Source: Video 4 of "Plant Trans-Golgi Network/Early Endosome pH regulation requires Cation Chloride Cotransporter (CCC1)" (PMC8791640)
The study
The authors study CCC1, a membrane protein that carries chloride together with potassium and/or sodium, and ask what it does inside plant cells. They compare wildtype Arabidopsis thaliana with plants in which the single CCC1 gene is knocked out by a T-DNA insertion.

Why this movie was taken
It is one of four time-lapses of root hairs, covering wildtype and ccc1 plants, each in control medium or in medium with 150 mM mannitol. This one is labelled ccc1-1 (a knockout line), control medium. The seedling was germinated in medium in a one-well microscopy slide and grown vertically; the root's maturation zone is filmed. It is a single panel of transmitted-light microscopy in grey, with no fluorescent marker. The methods give one image every 30 s for 6 h; the movie plays 48 min per second at 24 frames per second, about 2 min per frame. The printed clock runs from 0 to about 398 min. Scale bar 100 µm.

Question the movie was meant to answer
How do the root hairs of this plant behave over time in control medium, and at what rate and for how long do any of them elongate?

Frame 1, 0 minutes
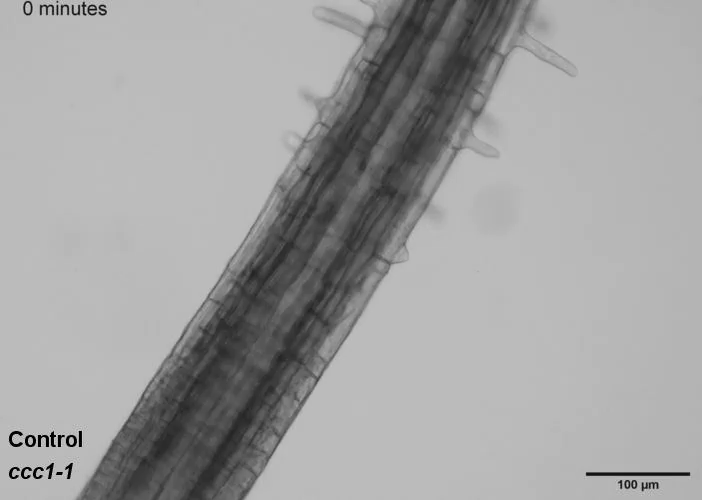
This is a young Arabidopsis root in which epidermal cells are leaving elongation and starting to make hairs, so position along it reads as developmental age. Toward the tip, the epidermal cells are hairless and look granular. Shootward they are longer and clearer, as expected when a large vacuole fills the cell. The first low bulge, about 15 µm high, sits near the end of one such cell, and farther shootward the hairs reach roughly 35 and then 55-60 µm.

In wildtype, ROP GTPases mark the outgrowth site on a hair-forming cell (trichoblast). Turgor then drives tip growth, typically at 1-2 µm/min, while actin-guided vesicles deliver membrane and wall material to the apex, and tip calcium, reactive oxygen species and pH keep wall yielding and secretion in balance. Ion uptake and vacuole filling sustain the turgor.

This plant lacks CCC1, a chloride-cation cotransporter that other work places in the Golgi and trans-Golgi network. Its loss could disturb ion balance in those compartments, and so secretion or osmotic regulation.

At time zero the mutant can clearly initiate hairs and build straight tubes. One frame cannot tell growing hairs from arrested ones; the test is how fast, and for how long, each tip advances.

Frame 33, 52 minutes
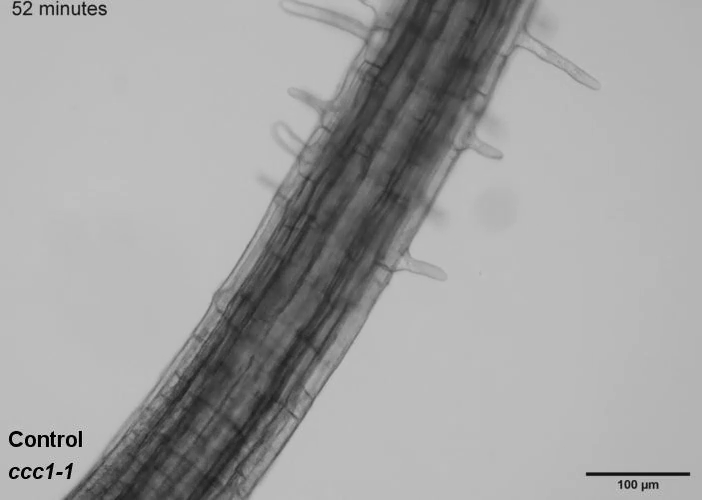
Most of the mutant's hairs are actively tip-growing, but slowly, and two have already stopped. The low bulge on the outer flank becomes a straight tube of about 45-50 µm, its tip advancing about 0.7-0.8 µm/min. The oldest hair on that side lengthens from about 58 to 83 µm, near 0.5 µm/min, and the most shootward hair opposite goes from about 55 to 85 µm at nearly 0.6 µm/min. In contrast, the roughly 35 µm outer-flank hair gains only 3-4 µm before stopping, and a short hair on the opposite flank adds about 14 µm, then halts abruptly near 35-40 minutes. Because neighbours keep growing beside both, arrest is probably local to each cell, perhaps through failing turgor, ion supply or apical secretion; transmitted light cannot separate these.

Initiation continues: on the opposite flank a new hair emerges from about 20 minutes, and farther tipward an epidermal cell starts bulging by about 34 minutes. Tipward epidermal cells also look longer and clearer, consistent with vacuole-driven expansion as maturation moves along the root. Losing CCC1 therefore does not block polarity or tip growth here. The rates sit below wildtype averages of about 1.3-1.5 µm/min from other work (PMC3792037), and below the roughly 1.0-1.2 µm/min of hairs in the matched wildtype movie.

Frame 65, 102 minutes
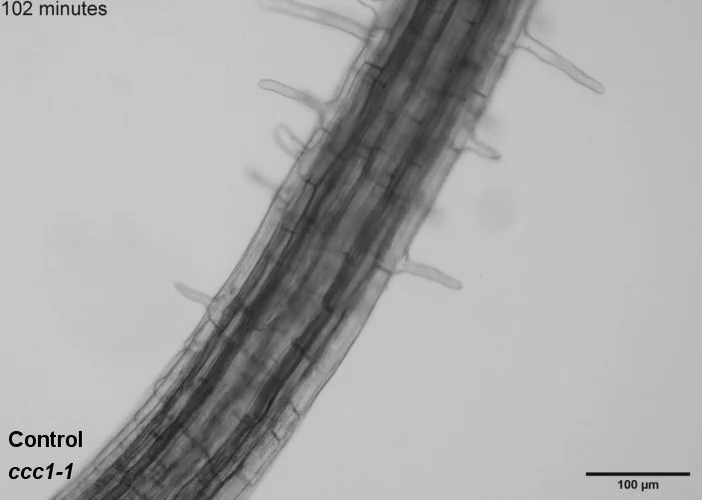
The mutant's hairs are now stopping one by one while new ones still grow out, so the defect looks more like a failure to sustain tip growth than to begin it. On the outer flank, the oldest hair creeps to about 90 µm and is nearly stationary from about 70-80 minutes. The youngest advances at roughly 0.5 µm/min, then nearly stalls at about 60 µm after 84 minutes, while the short middle hair stays arrested.

Opposite, the hair that emerged at about 20 minutes stops near 77 minutes, only about 35 µm long as far as its soft focus allows. The tipward bulge becomes a tube of roughly 35 µm, growing at about 0.7 µm/min; a hair farther shootward extends steadily at about 0.6 µm/min; and the most shootward one slows to about 0.4 µm/min as it passes 100 µm. Stopping therefore follows neither age nor a set length, and the growing neighbours argue against a root-wide stress. Each hair probably loses its own balance of turgor, ion supply and apical secretion; disturbed trans-Golgi ion handling could cause this, but is not visible here. Hairs in the matched wildtype movie are still growing at about 1 µm/min at this time, so these stops appear early.

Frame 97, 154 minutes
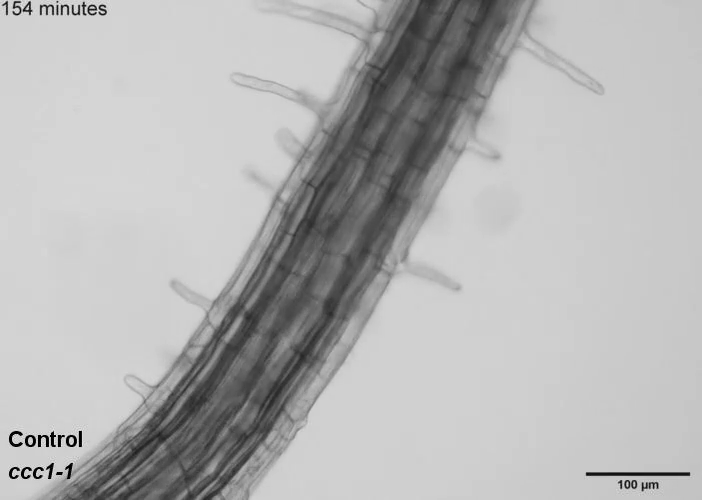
The mutant's hairs keep dropping out of tip growth while the epidermis keeps supplying new ones. On the outer flank all three established hairs are now arrested, at about 90, 35 and 60 µm. Opposite, the most shootward hair slows to a stop near 105-110 µm by about 120 minutes. The tipward hair, growing well earlier, adds only about 5 µm and stops abruptly near 40 µm by roughly 110-115 minutes, some 80 minutes after its bulge appeared. The hair between them keeps 0.5-0.6 µm/min, going from about 63 to 91 µm, so arrest still looks cell-by-cell.

Closer to the tip, another trichoblast bulges at about 110 minutes and makes a 30 µm tube at about 0.6 µm/min. A low bulge also forms on the outer flank late in the interval.

Arrested hairs stay tubular, without visible bursting or collapse, which argues against gross turgor loss. A subtler turgor shortfall, or failing delivery of wall and membrane from the trans-Golgi network, remains possible.

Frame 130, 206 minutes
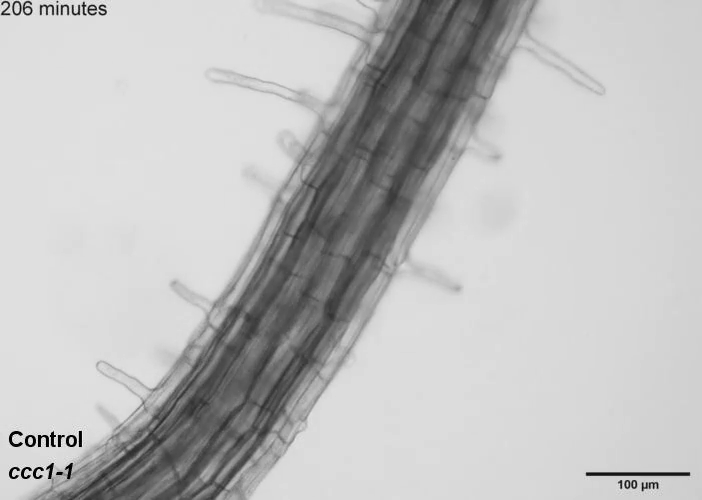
Tip growth in the mutant is now confined to a few hairs on the inner flank, and one of them shows that a ccc1 trichoblast can sustain it for more than three hours. This shootward hair advances another 23 µm, to about 115 µm, but its rate has begun to ease, from about 0.55 to 0.4-0.45 µm/min. The younger tipward hair nearly doubles, from about 30 to almost 60 µm at 0.6-0.7 µm/min, then stops within about ten minutes near 200 minutes, roughly 90 minutes after its bulge appeared. Just beyond it, another trichoblast bulges by about 166-180 minutes and makes a tube of roughly 25 µm, and a still younger neighbour begins to bulge by about 200 minutes.

The arrested hairs do not restart. On the outer flank the earlier low bulge has barely risen in about 50 minutes, and a second one, visible from about 170 minutes farther shootward, also stays low, so arrest can apparently also strike at the bulge-to-tube transition.

Hairs in rapid growth share a similar slow speed, while their growth periods differ widely. That is consistent with a rate limited by turgor or wall delivery, and with apical growth machinery that shuts down at a variable time in each cell.

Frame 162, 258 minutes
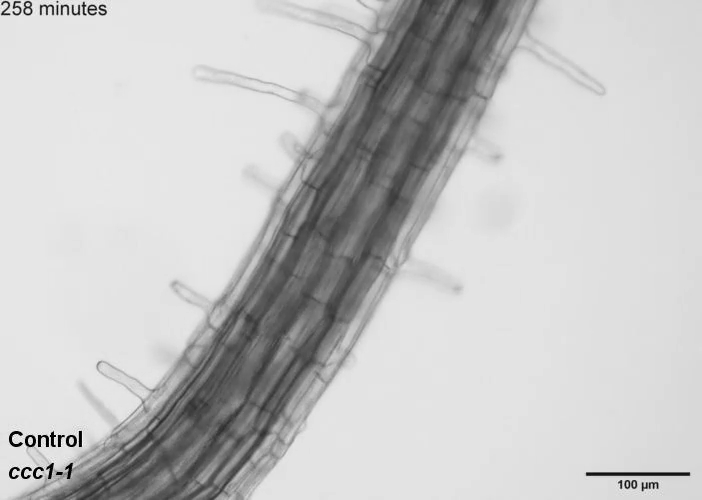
The mutant's tip growth shifts further to its youngest hairs, and the longest survivor is now winding down rather than stopping abruptly. The shootward hair on the inner flank adds only about 12-13 µm, to roughly 128 µm, so its rate falls to about 0.25 µm/min. The tipward hair that had been growing at 0.6-0.7 µm/min stays stopped near 60 µm. Its younger neighbour meanwhile grows from about 25 to 55 µm at nearly 0.6 µm/min. The next trichoblast toward the tip turns its bulge into a tube by about 216 minutes, advances at a similar 0.6 µm/min, and then all but stops by about 250 minutes at only 30-35 µm, so even a newly made hair can fail within an hour.

The similar slow speed across hairs therefore holds only early in their growth. Slowing and abrupt arrest both occur without visible collapse, so probably either turgor-building ion uptake or wall delivery to the apex fails at different rates in different cells. The long-arrested outer-flank hairs and low bulges do not recover, which argues against a temporary pause.

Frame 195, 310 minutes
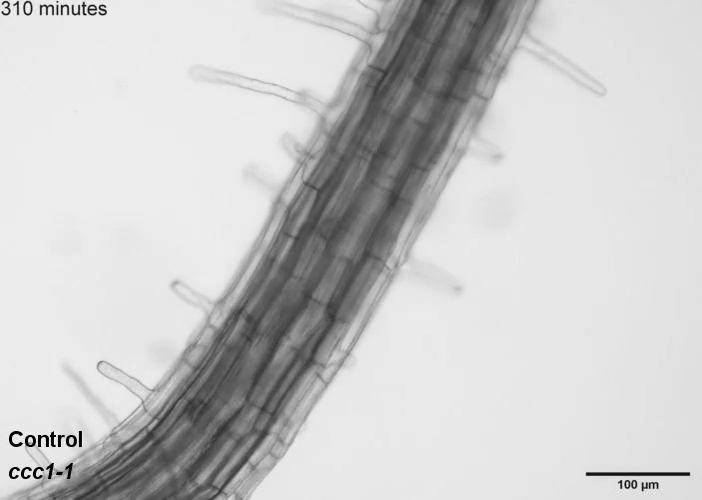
Tip growth in the mutant has narrowed to one clearly measurable hair, while a further trichoblast starts out of focus. The younger tipward hair on the inner flank lengthens from about 55 to nearly 80 µm, advancing fairly steadily at 0.4-0.5 µm/min. Some 140 minutes after its bulge appeared, it has outgrown the neighbour that stopped near 60 µm, again arguing against a preset final length.

The longest hair gains only about 4 µm and comes to rest near 132 µm by about 290 minutes. Its gradual decline over some 100 minutes suggests that wall supply or the turgor driving it weakened progressively, or that the apical wall stiffened. The next hair toward the tip stays short, near 30-35 µm, with almost no advance, although the printed label partly covers its apex.

Beyond the active hair, a strongly defocused outgrowth rises from the inner flank from about 275 minutes, so initiation is still going on, although its true length cannot be read. The other hairs, including the low bulges on the outer flank, remain stopped and uncollapsed.

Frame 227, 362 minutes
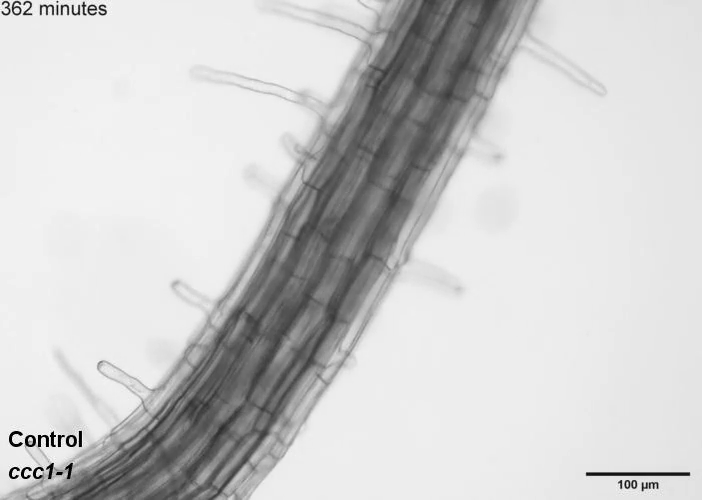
The mutant's last in-focus growing tube is now slowing, while the newest, defocused outgrowth keeps extending. The tipward inner-flank hair lengthens from nearly 80 to about 90-95 µm. Most of that gain comes by about 340 minutes, after which its soft-focus apex shows little further advance. Its average rate is near 0.3 µm/min, down from 0.4-0.5, so it is probably winding down as the longest hair did, although a pause cannot yet be excluded. The blurred outgrowth next to it lengthens in projection by roughly 10-20 µm, so at least one trichoblast is apparently still tip-growing, more slowly as seen here, though part of its growth may point out of the focal plane.

The longest hair holds near 132 µm, and the shorter hairs and the low bulges remain arrested but intact. Because these cells stop at very different lengths without collapsing, their walls probably no longer yield enough, or receive too little new material, for the turgor available. Altered trans-Golgi ion handling could contribute, but these frames do not test it.

The epidermal cross-walls keep their spacing, so the trichoblasts here have largely finished elongating.

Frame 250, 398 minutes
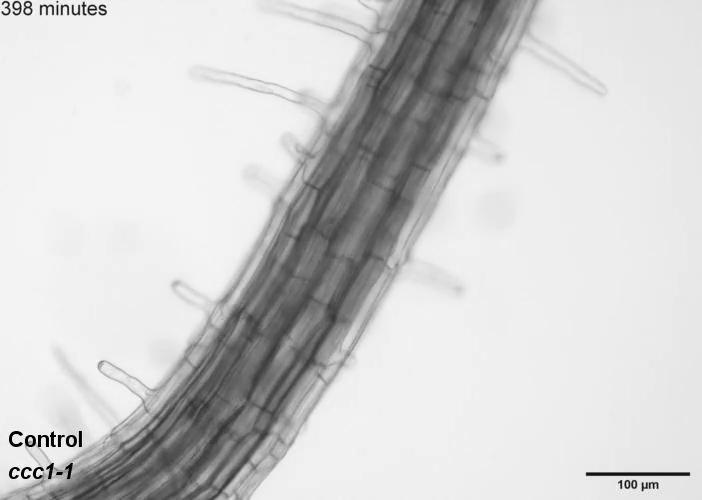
Tip growth has come to a near-complete stop in every in-focus hair of this mutant root, and only the blurred youngest outgrowth still appears to advance. The last measurable hair, tipward on the inner flank, gains about 3 µm, to 95-98 µm. With little progress since about 340 minutes, its slowdown now looks more like arrest than a short pause, after roughly 170 minutes of growth. Beside it the defocused outgrowth continues to extend by a few micrometres or more in projection, so the tissue is still able to support tip growth. The longest hair holds at about 132 µm, and the shorter tubes and low bulges neither restart nor collapse.

Over the whole movie, hairs mostly advanced at 0.4-0.8 µm/min, but stopped anywhere from about 30 to 132 µm. Polarity and tube-building are therefore intact without CCC1, while growth is slow and often cut short, probably through impaired osmotic regulation or delivery of wall and membrane. Stopping as such is not a mutant trait: hairs in the matched wildtype movie also wind down, mostly between about 170 and 290 minutes, but after growing at 1.0-1.2 µm/min to roughly 190-230 µm. Imaging stress or age could therefore contribute to the late arrests here, but explains the early ones less well.

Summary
Epidermal trichoblasts select an outgrowth site, then extend a tube at its tip. Turgor stretches the apical wall while secretion supplies new wall and membrane, so growth depends on ion uptake and Golgi/trans-Golgi traffic. This ccc1-1 root starts hairs throughout the movie. On the inner flank new outgrowths appear progressively closer to the root tip, at about 20, 34, 110, 166-180 and 200 minutes, and a defocused one follows from about 275 minutes, while tipward epidermal cells elongate and clear.

Growing hairs form straight tubes but stop one by one. On the outer flank, hairs of 35, 60 and 90 µm stop by about 15-30, 86 and 80 minutes. On the inner flank, two short hairs stop at about 37 and 77 minutes, others near 40, 105-110 and 60 µm at about 112, 120 and 200 minutes, and a 30-35 µm hair at about 250. The longest fades to arrest near 132 µm by about 290 minutes, and the last in-focus one reaches 95-98 µm with little gain after about 340. None visibly bursts, collapses or restarts. In other work ccc1 plants have disturbed trans-Golgi pH and reduced vesicle traffic (PMC12363952), so poor osmotic regulation and impaired delivery to the apex are both plausible causes.

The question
The mutant's hairs begin normally shaped tubes, mostly elongate at 0.4-0.8 µm/min, and then slow or stop. Visible growth lasts from about 10-30 minutes in the earliest-arrested hair to nearly five hours in the longest. Hairs whose whole life is seen grow for about 50-170 minutes, and final lengths span roughly 30-132 µm. Frames at 0, 102 and 206 minutes show growth beside arrested neighbours; 310 and 398 show near-complete arrest of the in-focus hairs.

The matched wildtype movie gives the contrast: its hairs advance at 1.0-1.2 µm/min, wind down mostly between about 170 and 290 minutes, and reach roughly 190-230 µm. Stopping is therefore shared; slowness and early loss of some hairs are what set this root apart. The answer is clear for in-focus hairs here, but partial overall. Older hairs began before filming, some tips are blurred or cut off, one blurred hair is still extending at the end, and one root per genotype cannot by itself assign the defect to CCC1.

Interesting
1. Hairs stop in two ways. Several short ones go from near full speed to almost none within 10-15 minutes, while the longest takes over 80 beside them. Hairs I measured in the wildtype movie, and in the movie of ccc1-1 with 150 mM mannitol, all decelerate over about 35-90 minutes. Sudden arrest may thus belong to the mutant in control medium, as if the calcium/ROS tip machinery or secretion failed outright rather than running down. I am confident of the pattern, not the cause, and long hairs may simply slow more gradually. Tip calcium, pH and secretory-vesicle reporters, with pressure-probe measurements, could separate these.

2. Initiation moves tipward by roughly 200 µm in about 180 minutes while older hairs arrest. Starting a hair may therefore need less CCC1-dependent supply than sustaining one. I am moderately sure, since tissue elongation shifts the bases. Inducible CCC1 restoration before or after bulging, with ROP imaging, would test it.

3. The root bends progressively, and later hairs succeed mostly on the concave flank, whereas two late bulges on the convex flank stall. Bending could alter auxin or wall tension, but the wildtype root is also curved and grows long hairs on both flanks, so bending alone does not stop them. Different cell files in profile may explain it. My confidence is low. Imposed bending with an auxin reporter and hair counts around the whole root would test it.

